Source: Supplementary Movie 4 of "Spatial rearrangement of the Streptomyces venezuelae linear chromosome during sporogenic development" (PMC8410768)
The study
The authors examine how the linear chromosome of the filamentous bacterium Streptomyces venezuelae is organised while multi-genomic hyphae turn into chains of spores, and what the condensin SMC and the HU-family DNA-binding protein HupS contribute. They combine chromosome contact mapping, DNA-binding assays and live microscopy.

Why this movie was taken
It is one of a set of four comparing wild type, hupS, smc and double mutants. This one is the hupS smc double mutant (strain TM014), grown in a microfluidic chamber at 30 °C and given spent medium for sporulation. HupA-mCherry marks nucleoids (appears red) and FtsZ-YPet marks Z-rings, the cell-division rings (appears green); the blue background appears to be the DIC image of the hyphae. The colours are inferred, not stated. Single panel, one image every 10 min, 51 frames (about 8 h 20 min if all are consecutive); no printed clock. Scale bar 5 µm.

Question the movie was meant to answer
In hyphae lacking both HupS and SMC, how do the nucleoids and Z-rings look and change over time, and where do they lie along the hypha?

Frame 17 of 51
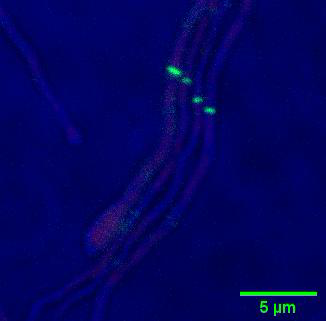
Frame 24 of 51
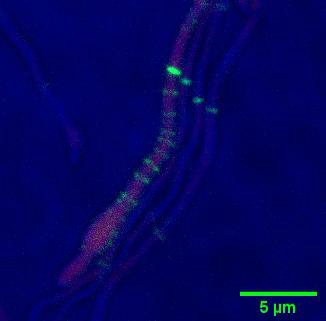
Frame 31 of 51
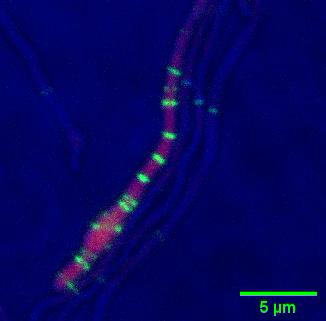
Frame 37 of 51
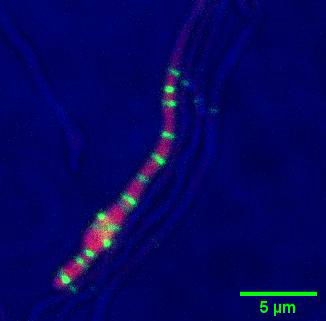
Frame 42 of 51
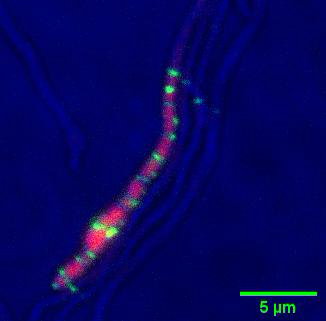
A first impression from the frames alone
A first Z-ring ladder dissolves and a second, sparser one sharpens almost all at once. Frames: bands are distinct at frames 22-24, blur at 25-26, and return as fewer, brighter rings by frame 31. Some sites are kept, others merge or vanish. The change spans many micrometres, including the swelling and near-tip region, within about 20-30 min, and begins around when tip extension stops. Inference: a hypha-wide switch, such as an FtsZ threshold, a ring stabiliser or a signal tied to growth arrest, may act on provisional rings. Wild-type rings are reported in other work to keep their positions once clear. Loss of HupS and SMC could therefore make early sites unstable, for example because DNA is badly arranged, but focus drift at frames 25-26 must be excluded.

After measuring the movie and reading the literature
Some division rings relocate before becoming final
In one filament of a Streptomyces mutant, about half of the first faint division rings were lost and rings appeared at new places nearby, mostly within 10-30 minutes, before the final rings became bright and the DNA separated between them.

A Streptomyces filament becomes a chain of spores by laying down many FtsZ rings. The first reader saw one ladder dissolve and a sparser one appear in a hypha lacking HupS and SMC, and proposed a hypha-wide switch caused by disordered DNA.

Two limits first. There is one hypha of this genotype, and the tests that would decide the matter (more hyphae, z-stacks, faster imaging) cannot be run here.

What is seen is a partial re-siting. Of 7 frame-25 bands that could be followed, 4 match final sites. Rings at 8.0, 10.5 and 11.6 um are lost, and rings at 7.3 and 11.0 um appear where there were gaps, while 9.4, 12.7 and 14.3 um stay. The overall pattern flips between frames 25 and 27 (early/late correlation 0.92/0.19 to 0.34/0.82), but single sites are less abrupt: 10.5 had been fading since frame 20, and 11.6 lingers to frame 28. Stage drift is at most 0.2 px and two of three fitted neighbouring septa stay equally sharp, so defocus is unlikely. FtsZ signal dips only about 12%, and the distal third already has its final pattern. Thus neither general dissolution nor a uniform switch occurred. Brightening follows at frames 29-31, after the tip stops.

Does losing HupS and SMC cause this? The evidence is divided. At a comparable fraction of peak mean FtsZ, or less, the other four ladders already resembled their final pattern better. But aligned by time, 50 min before half-amplitude, ring survival here (0.57) sits within the range of wild type (0.50), hupS (0.22) and smc (0.75-0.86), and one wild-type frame of similar band amplitude matches its final pattern just as poorly. The safer reading is a labile early stage shared by all strains and unusually visible in this hypha. Clear nucleoid gaps appear only after the new sites are taken, but early red contrast is too low to rule out guidance by DNA.

The paper reports lowered Z-ring stability and irregular placement in smc and hupS smc strains. Supplementary Fig. 7C appears to show this hypha through the change, without comment, and tracking only rings seen for over 90 min would omit provisional ones. The nearest opened work describes migrating, irregular rings in a sepX dynB mutant. An older study of FtsZ assembly dynamics was unavailable.

Verdict: real local re-siting in one hypha, a new case of known Z-ring instability; its cause is untested.

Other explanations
1) Loss of HupS and SMC makes early sites less reliable (about 0.3; a sub-case of the best explanation). For: mean-FtsZ-matched comparison and the paper's population data on lowered ring stability. Against: time-aligned survival is within the range of the other strains; n=1. 
2) Defocus or axial shift of the same rings (about 0.05). For: slightly lower contrast at frame 26, one of three fitted neighbouring septa broadens. Against: no drift, other septa unchanged, some rings fixed while gaps become rings; allowing 0.5 um shift still gives 0.07-0.17 for frames 21-25 against frame 32. 
3) Rings slide or fuse rather than disassemble and re-form (about 0.4; describes the exchange, not exclusive). For: 11.0 lies between 10.5 and 11.6; 6.6 to 6.3 is small. Against: frame 26 shows 7.2 with 8.0 and 11.0 with 11.6. Undecidable at 10 min. 
4) A hypha-wide FtsZ threshold triggers the exchange (about 0.05-0.1). Against: mean FtsZ is flat across frames 25-28 and the distal third does not switch. A threshold for the later sharpening is compatible but untested. 
5) Nucleoid gaps choose the new sites (about 0.15). For: final rings lie in final gaps (-0.89), and red is weakly anti-correlated with late rings at frame 28 (-0.36). Against: clear anti-correlation only at frames 30-32 (-0.53, -0.77), and red at frames 22-25 favours neither set (-0.21, -0.22). Low red contrast early makes this weak evidence.

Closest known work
Nearest opened: PMC8748795 (SepX; passages). Same kind: migrating, irregular, poorly confined Z-rings in S. venezuelae sepX dynB hyphae; wild-type ladders form fast and near-synchronously after growth stops. Left as new: band-by-band record of part of a ladder being replaced before rings brighten, in one hupS smc hypha. 
PMC8410768 (source; opened): lowered ring stability and irregular placement in these strains; no replacement described. 
PMC7968930 (SepH; passages): sepH rings fail to assemble; states that assembled rings disassemble in dynAB mutants (Schlimpert 2017, not found or opened). 
PMC2625393 (passages): S. coelicolor FtsZ passes through patches, filaments and multi-foci septa before the final ladder; an immature stage is known. 
PMC4852455 (ParA/ParB; passages): growth stops at Z-ring formation; unsegregated DNA affects ring assembly. 
PMC11481543 (CglA; passages): swollen hyphae fail to form ladders. 
PMC1082811 (Grantcharova 2005, FtsZ assembly dynamics in sporulation): tried, not in the open collection; may contain a precedent.

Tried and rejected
Rejected: drift, spliced frames and simple defocus; whole-ladder dissolution and a uniform hypha-wide switch; FtsZ level as trigger of the exchange; axial shift. 
Withdrawn after checking my own numbers: that the labile stage lasts longer here than in other strains (time-aligned survival does not show it); that the early ladder was evenly spaced (true of frame 22 only); that all sites switched in 10-20 min (10.5 faded earlier, 11.6 later). 
Limits: one hypha, 7-8 rings; wild-type and smc fields drift, so lag-tolerant correlation was used; chance survival is 0.27 here and 0.32-0.50 in the others because of tighter spacing or search rules, so survival fractions are not strictly comparable; display scaling differs between files. Positive control: the same routine finds stable ladders in wild type and smc.

